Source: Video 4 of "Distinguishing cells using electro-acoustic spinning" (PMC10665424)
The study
The authors place suspended cells, oil droplets and solid particles in small capillaries and apply AC electric fields, acoustic fields, or both combined, to test how suspended objects respond and whether the response depends on their electrical and mechanical properties.

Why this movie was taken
It shows human MCF-7 breast cancer cells in the combined field, filmed in the middle of the capillary, far from the electrode walls. Two insulated copper wires form the channel walls. A sinusoidal voltage on them gives a linear, non-rotating electric field, and their vibration adds ultrasound at the same frequency. Cells are suspended in a low-conductivity mannitol medium. Live bright-field imaging, 40x objective, no fluorescent marker. The related figure panel uses 25 V/mm at 100 kHz; the movie's own settings, any cell treatment and the frame interval are not stated. No clock is printed. The scale bar at top right reads 10 µm in the last frame and is hard to read in the first. The first and last frames show different cells, so the file may join several clips.

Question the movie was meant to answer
How do suspended cells behave in the combined field, and do cells at different positions in the view behave alike?

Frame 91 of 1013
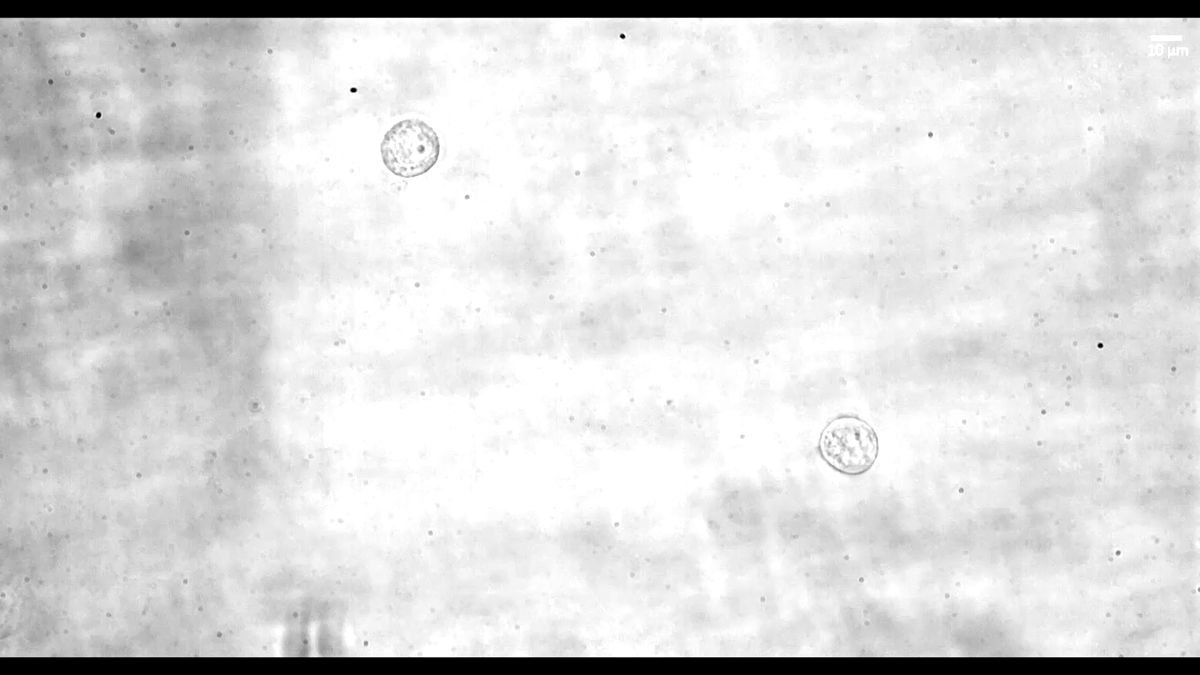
These are MCF-7 cells, epithelial breast cancer cells that normally spread on a surface and grip their neighbours. In suspension they lose those contacts, and cortical actomyosin tension under the membrane probably keeps them round. The two here are nearly spherical, about 19–20 µm across by the scale bar, with smooth, unbroken outlines and no obvious blebs, so neither looks grossly damaged, although bright-field alone cannot prove viability.

Electrically, each cell is a conductive cytoplasm wrapped in a thin insulating membrane. In poorly conducting mannitol, an AC field charges that membrane and polarises the cell; how fully depends on membrane capacitance and on cytoplasmic and medium conductivity. A linear field should exert no steady torque on an isolated symmetric sphere, unlike the rotating field used in electrorotation. Ultrasound acts through density and compressibility, and can also drive streaming that drags on the cell surface. The experiment asks what the two together do to a cell's position, orientation and shape.

The cells lie roughly nine diameters apart, so direct contact or strong dipole attraction between them is unlikely. Their granular interiors, especially the upper cell's off-centre dark inclusion, provide natural markers for rotation. One frame cannot show whether they are moving or whether the field is on.

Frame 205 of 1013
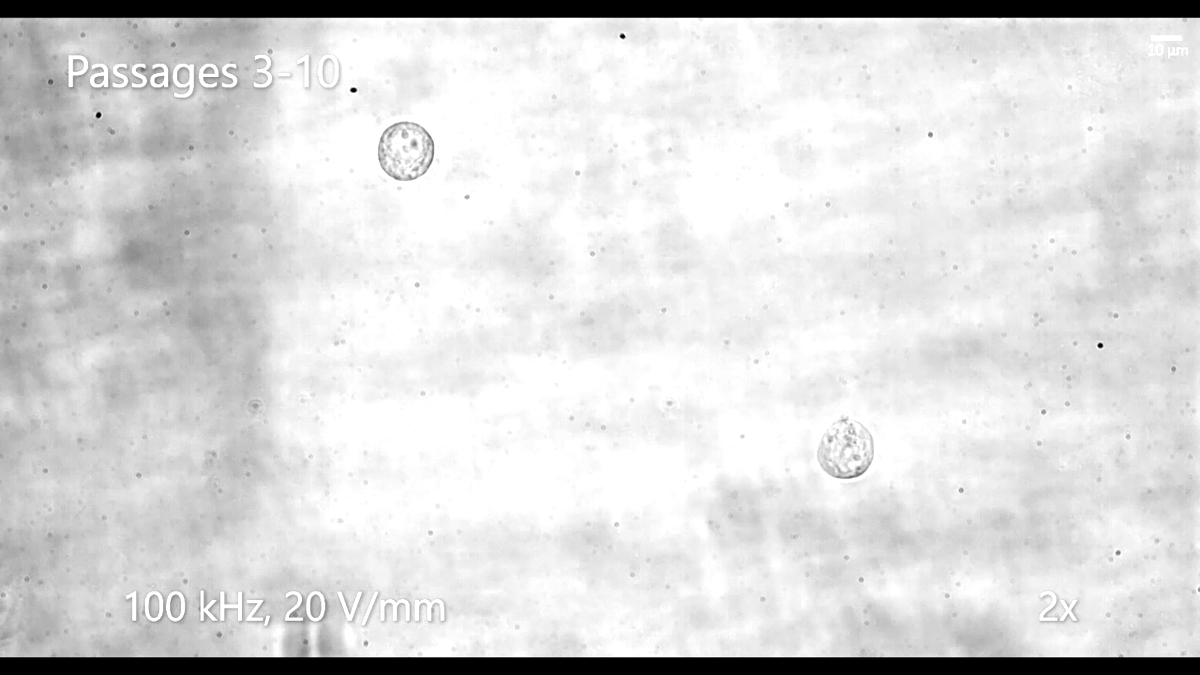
Both MCF-7 cells are spinning clockwise nearly in place, as the caption gives 100 kHz and 20 V/mm. The upper cell's dark inclusion circles from its right side through the bottom and left to the upper right, about 300°. The lower cell turns faster: its granule cluster goes round by about 440°, carried with its slightly oval outline. Faint debris beside the upper cell circles in the same sense, so each cell appears to turn as one body rather than churning inside a fixed cortex.

Neither cell turns exactly about its centre. The upper one also travels round a loop of about 1.5 µm radius, and the lower one round a smaller loop, each roughly once per turn. Attached debris or uneven mass or polarisability could displace the axis. Late on, further inclusions sharpen while both cells darken and the debris fades, so this is refocusing rather than a cellular change.

A uniform linear field alone should not turn an isolated sphere steadily, although human cells have been seen to self-rotate in non-uniform, non-rotating AC fields near electrode edges (PMC3988152). Ultrasound-driven streaming, or coupling between acoustic motion and the polarised membrane, are candidates this clip cannot separate. Active motility is an unlikely cause. Both outlines stay intact.

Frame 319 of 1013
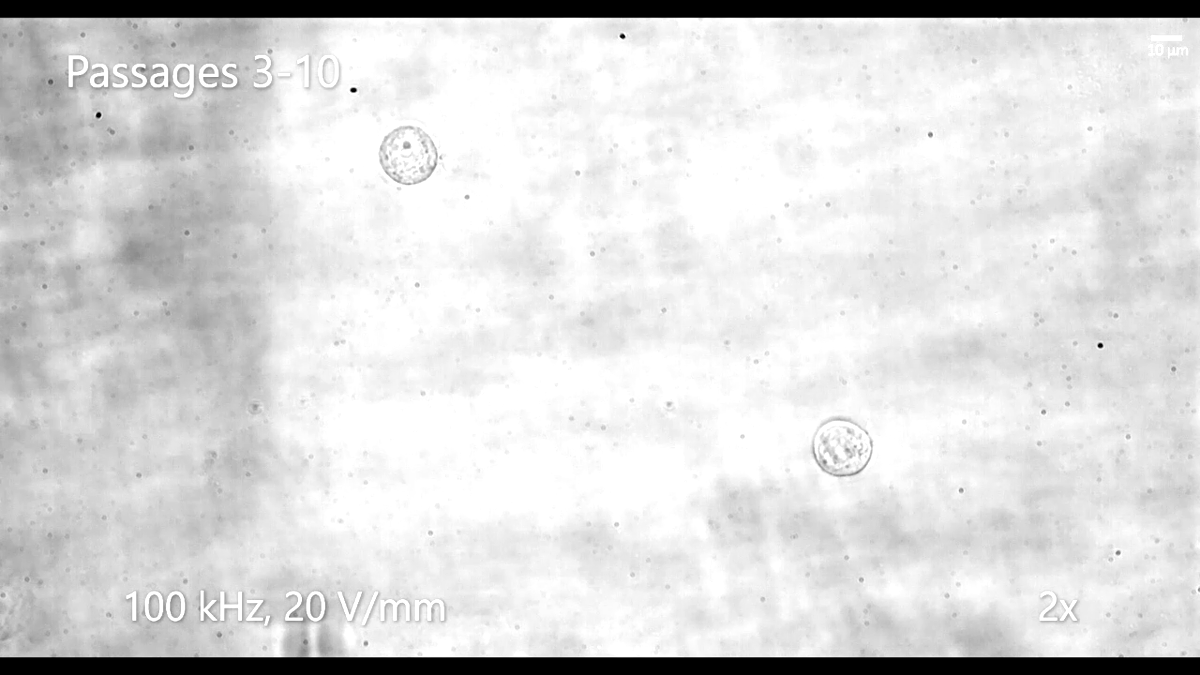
Both MCF-7 cells are still being driven round clockwise at their own steady paces. The upper cell's dark inclusion passes from the upper right through the right side, bottom and left to the top, about 290°, while the lower cell's granules and oval axis go round by about 430°. Each keeps almost exactly its earlier rate, and the lower one stays about one and a half times faster. At this scale viscosity stops rotation almost immediately, so a torque is still balancing drag in each cell. Debris keeps a roughly constant angle ahead of the upper cell's inclusion, strengthening the case that the cell turns as one body with debris probably stuck to it.

Each cell's centre keeps looping by 1–1.5 µm, once per turn of that same cell. Being carried round a common vortex should give neighbours similar loop times, so off-centre spinning explains this better. The different rates may reflect cell shape, membrane properties, depth or local forcing.

Both cells lose contrast together and the second inclusion disappears as debris returns to focus, so this is refocusing rather than cytoplasmic change. Neither cell swells or blebs visibly, so rotation proceeds without obvious damage.

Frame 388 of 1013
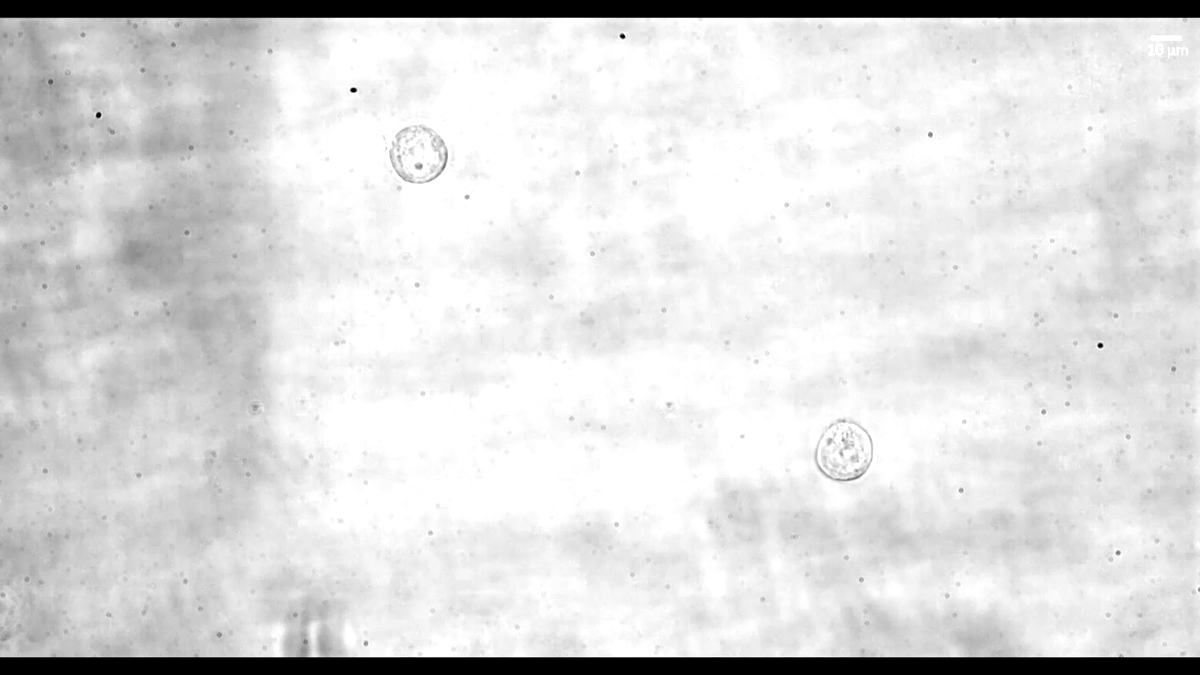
Both MCF-7 cells keep turning clockwise at nearly the same paces as before. The upper cell's dark inclusion sweeps from top through right to bottom, about half a turn, while the lower cell turns about three-quarters of the way round, still one and a half times faster. The inclusion stays roughly the same distance from the upper cell's centre and the attached debris stays about a quarter-turn ahead, which supports whole-body rotation about an axis close to the viewing direction. Turning continues as the voltage caption leaves, so there is no sign yet that the driving torque has changed.

The upper cell's centre ends about 3 µm closer to the lower cell's side, but most of this is half of the loop it makes on every turn; the underlying drift is only about a micron. Little net flow is needed to explain it.

The lower cell's long axis rotates with its granules. An oval that keeps reorienting suggests built-in asymmetry rather than steady stretching along the electric field. Both outlines remain intact.

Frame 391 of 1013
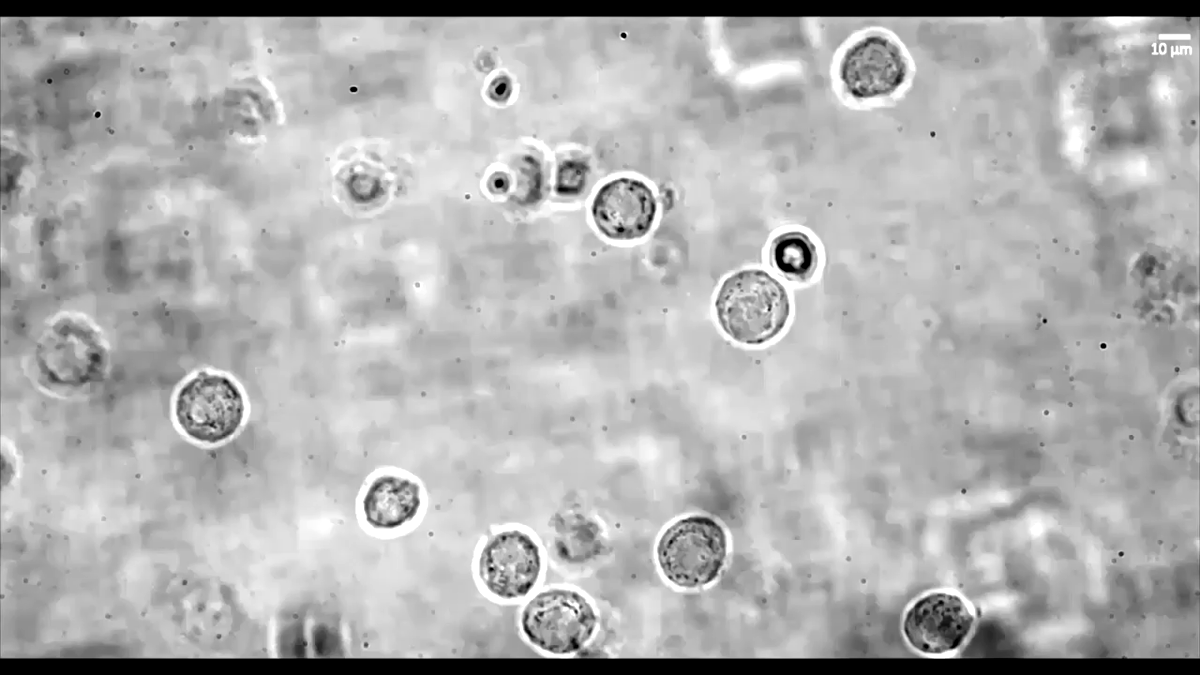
A second MCF-7 population now replaces the first pair: over a dozen cells appear within three frames, too fast for any cell movement, so this is a new clip and the earlier rotation cannot be carried over to these cells.

The denser suspension makes cell-cell interactions possible. Most sharp cells are about 17–22 µm across, but two near the bottom touch or nearly touch, and a larger cell of about 24 µm abuts a small, dark-rimmed sphere that could be a shrunken dying cell, debris or a bubble. Induced dipoles attract polarised cells aligned along a field, and acoustic forces can also gather them. Leftover cadherin adhesion or chance overlap could give the same pairs.

Several cells are blurred, so they probably sit at other depths, where streaming and acoustic forces may differ. Slightly oval cells point in different directions, arguing against one uniform electrical stretch. The strong halos are probably a focus or illumination effect. Whether neighbours spin alike needs later frames.

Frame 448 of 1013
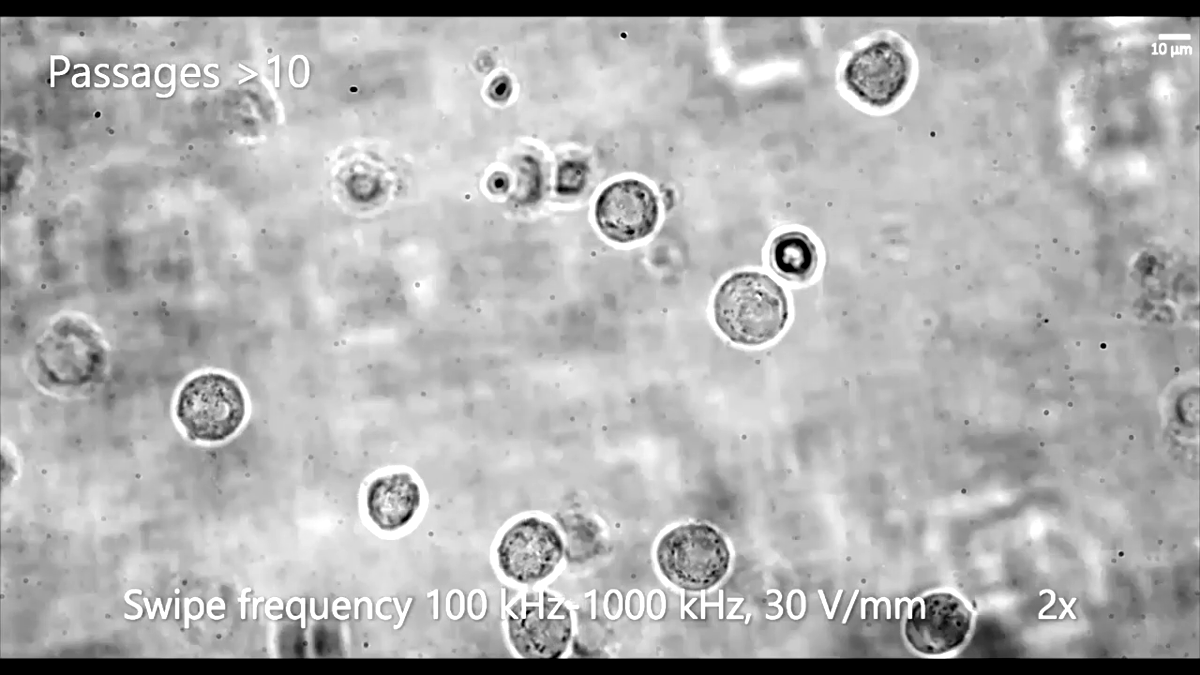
All the in-focus single MCF-7 cells are turning clockwise while mostly holding position. Their granules and slightly oval outlines go round by different amounts, from a little under half a turn in the uppermost cell to nearly a full turn in the smallest and in the one with dark inclusions, with no simple order by size. Well-separated cells turn as readily as paired ones, so rotation does not require a touching partner. The low pair also orbits as a doublet: its partners stay in contact while the line joining them turns roughly 35° clockwise, gaining speed slightly. Its upper partner spins several times faster than that line, so its contact must slip. Hydrodynamic coupling, dipole attraction or weak adhesion could keep the two together.

The large cell spins against its motionless dark-rimmed neighbour, which argues against firm attachment there. A blurred cell beside a spinning one shows no turn at all; blurred cells may be wall-bound or at depths with weaker forcing. One is overlapped by the doublet without being displaced, so it probably lies at another depth.

The captions give a 100–1000 kHz sweep at 30 V/mm, 2x playback and "Passages >10", probably culture passage number. Without an instantaneous frequency, I cannot assign spin rates to membrane polarisation or acoustic resonance, nor compare them fairly with the first clip.

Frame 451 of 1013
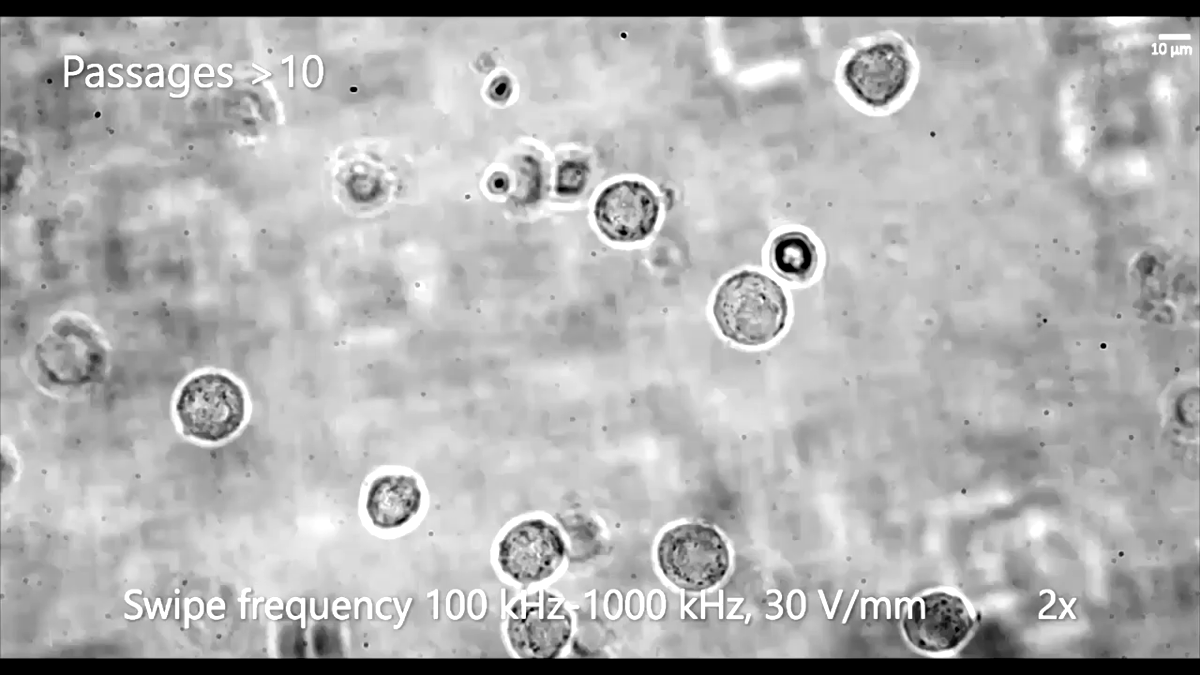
The in-focus MCF-7 cells continue the same clockwise turn over these three frames and stay where they were. In the sharp cell at the left, the notch in the lower-left outline moves about 10–15° clockwise, and the crescent-shaped inclusion inside swings the same way. Surface and interior marks moving together fit whole-cell rotation at the pace seen in the previous interval, so the driving torque has not changed. The oval cell and the doublet's upper member also turn a little, and the doublet stays joined.

The blurred cell beside the sharp one keeps its dark rim spot at the same angle, as it did throughout the previous interval. Blur therefore does not hide its motion, which favours this cell being weakly driven or held at a wall. No cell swells, blebs or breaks, and nothing here marks a response to a particular frequency in the sweep.

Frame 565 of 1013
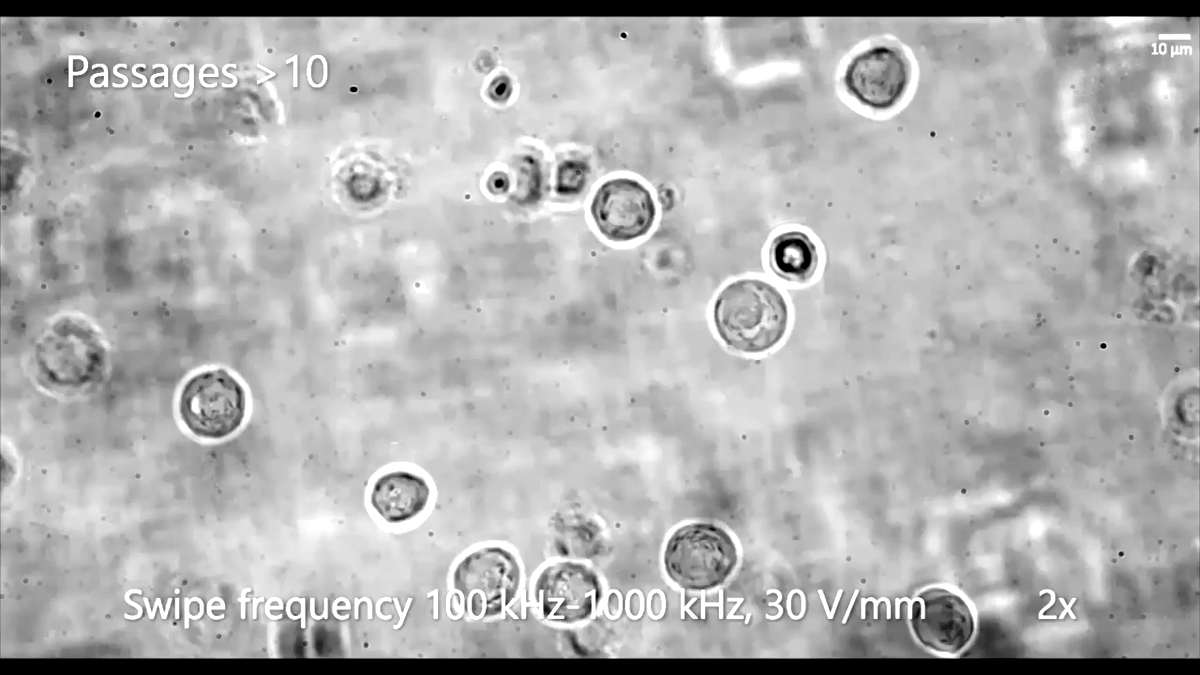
The spinning MCF-7 cells all speed up together. At about frame 474 every tracked single cell's clockwise rate rises by a factor of about 1.5 to 1.9, then climbs slowly: the left cell goes from about 4 to 8° per frame and the small oval cell from about 6 to 13°. A step shared by well-separated cells points to the applied drive, probably the swept frequency, rather than to cellular change. The unequal gains suggest that each cell's size, shape, electrical or mechanical properties also matter. At these speeds granules draw out into arcs, so smoother interiors here are motion smear.

The doublet is driven clockwise too. The line joining its cells turns by a further 105° or so, hardly moving around the step, then fastest mid-interval. With the earlier 35°, this exceeds the 90° that simple dipole alignment along a fixed axis could produce, so a continuing torque is needed. Late on its centres move apart by 2–3 µm, so the bond is weak.

The large cell moves about 2 µm from its stationary dark-rimmed neighbour, further weakening firm adhesion. The blurred cell beside the doublet stays put as its partner slides off it, supporting a separate depth. Forcing is therefore uneven with depth, while outlines stay intact.

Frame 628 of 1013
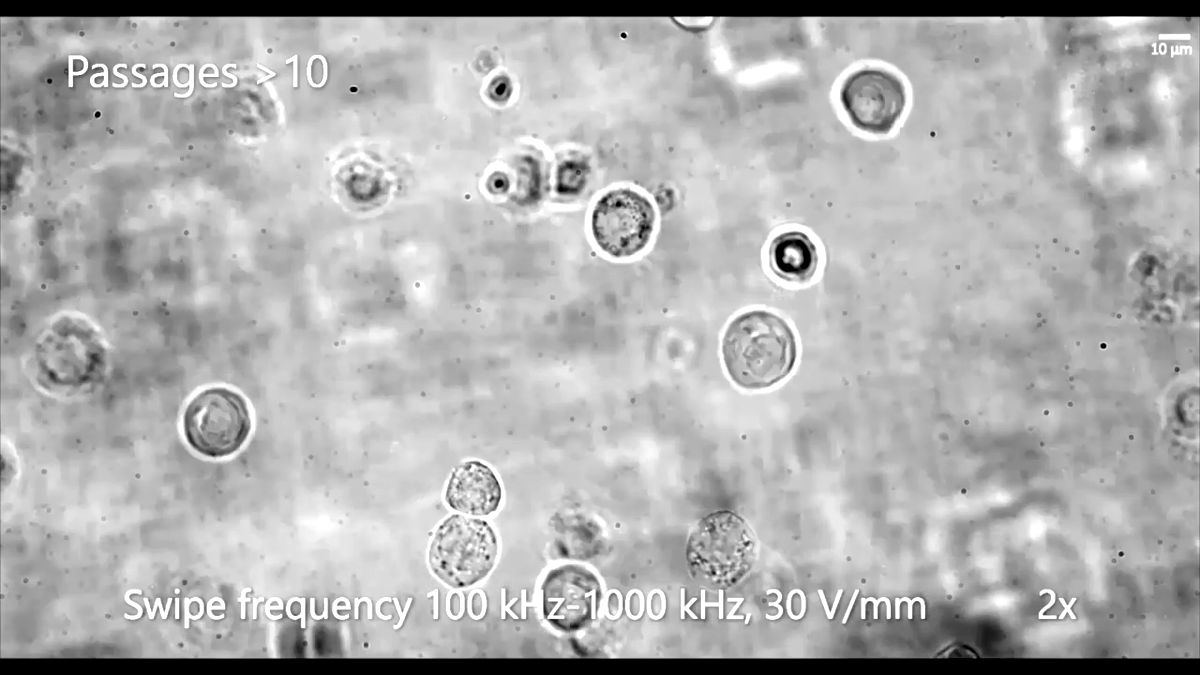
The MCF-7 suspension splits: some cells spin faster while others stop, and from about frame 600 the free cells begin to drift. The doublet turns a further 15–20° clockwise and separates. One former partner is then joined by the small oval cell, which approaches slowly and suddenly closes the last gap, as short-range dipole attraction would do, though flow may help. Both had been spinning at about 13–17° per frame; on contact their own spin drops to almost nothing, while the pair as a unit turns about 25–30° clockwise. Contact or dipole alignment therefore seems to overcome the torque on each cell.

The lone cell to their right also stops, from about frame 614, without a sharp partner, and the upper cell slows to about a third. The left and uppermost cells meanwhile speed up, so this is not a loss of drive everywhere. Granules become sharp in each cell as its spin stops, which mainly reflects the end of motion smear. The lone cell's bright rim also fades, which smear cannot explain; a change of depth or loss of cytosol could.

Several upper cells drift about 4–10 µm toward the lower cells, and an out-of-focus particle goes much farther, suggesting depth-dependent flow. Blurred cells and the dark-rimmed sphere stay put, consistent with wall attachment.

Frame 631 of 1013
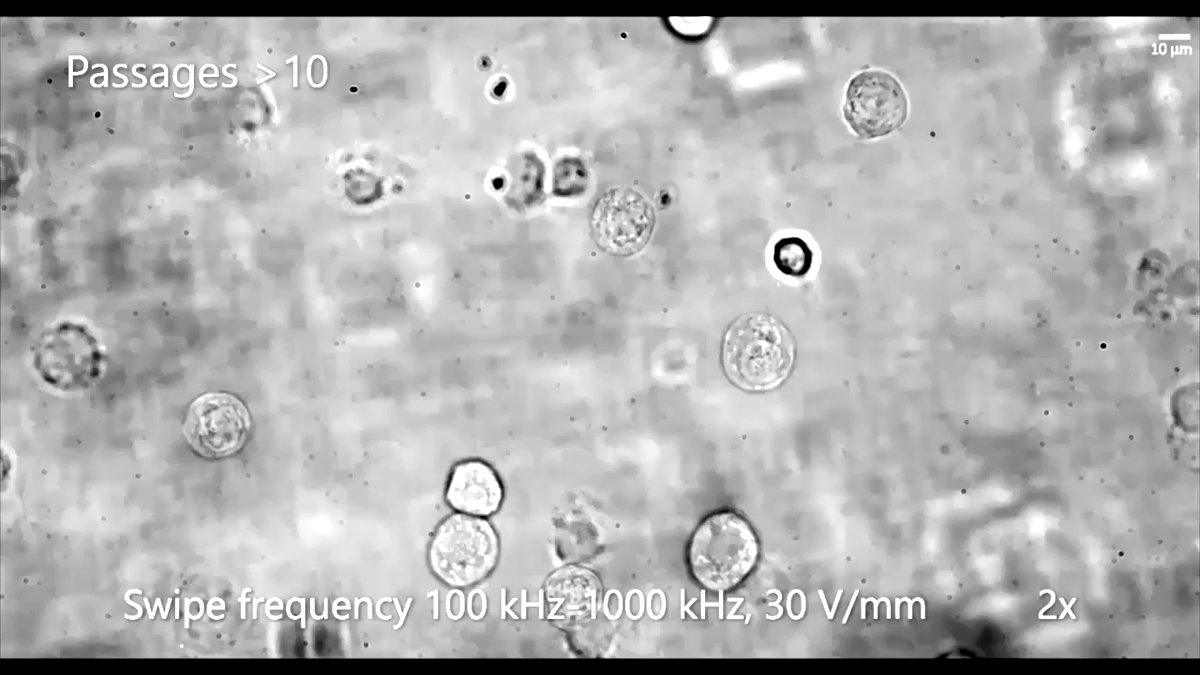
The MCF-7 cells barely move over these three frames. Instead, nearly the whole population changes contrast at once: the upper, left and large cells lose their bright rims and show fine granules, and even the stationary dark-rimmed sphere changes. A change this abrupt and shared, without swelling or displacement, is best explained by refocusing. The background specks stay sharp through it, so they probably lie on the optics.

The joined pair and the lone cell, whose spin had stopped, now show dark edges and bright interiors. They still refract light strongly, which argues against much loss of cytosol, and they look different from their neighbours, so they probably sit at a different depth. They had more likely risen or sunk, perhaps through streaming, dielectrophoretic or acoustic forces; leakage is unproven.

The pair remains joined at the same angle. The lone cell's smoother central zone may be its nucleus. Rotation cannot be judged across the refocus.

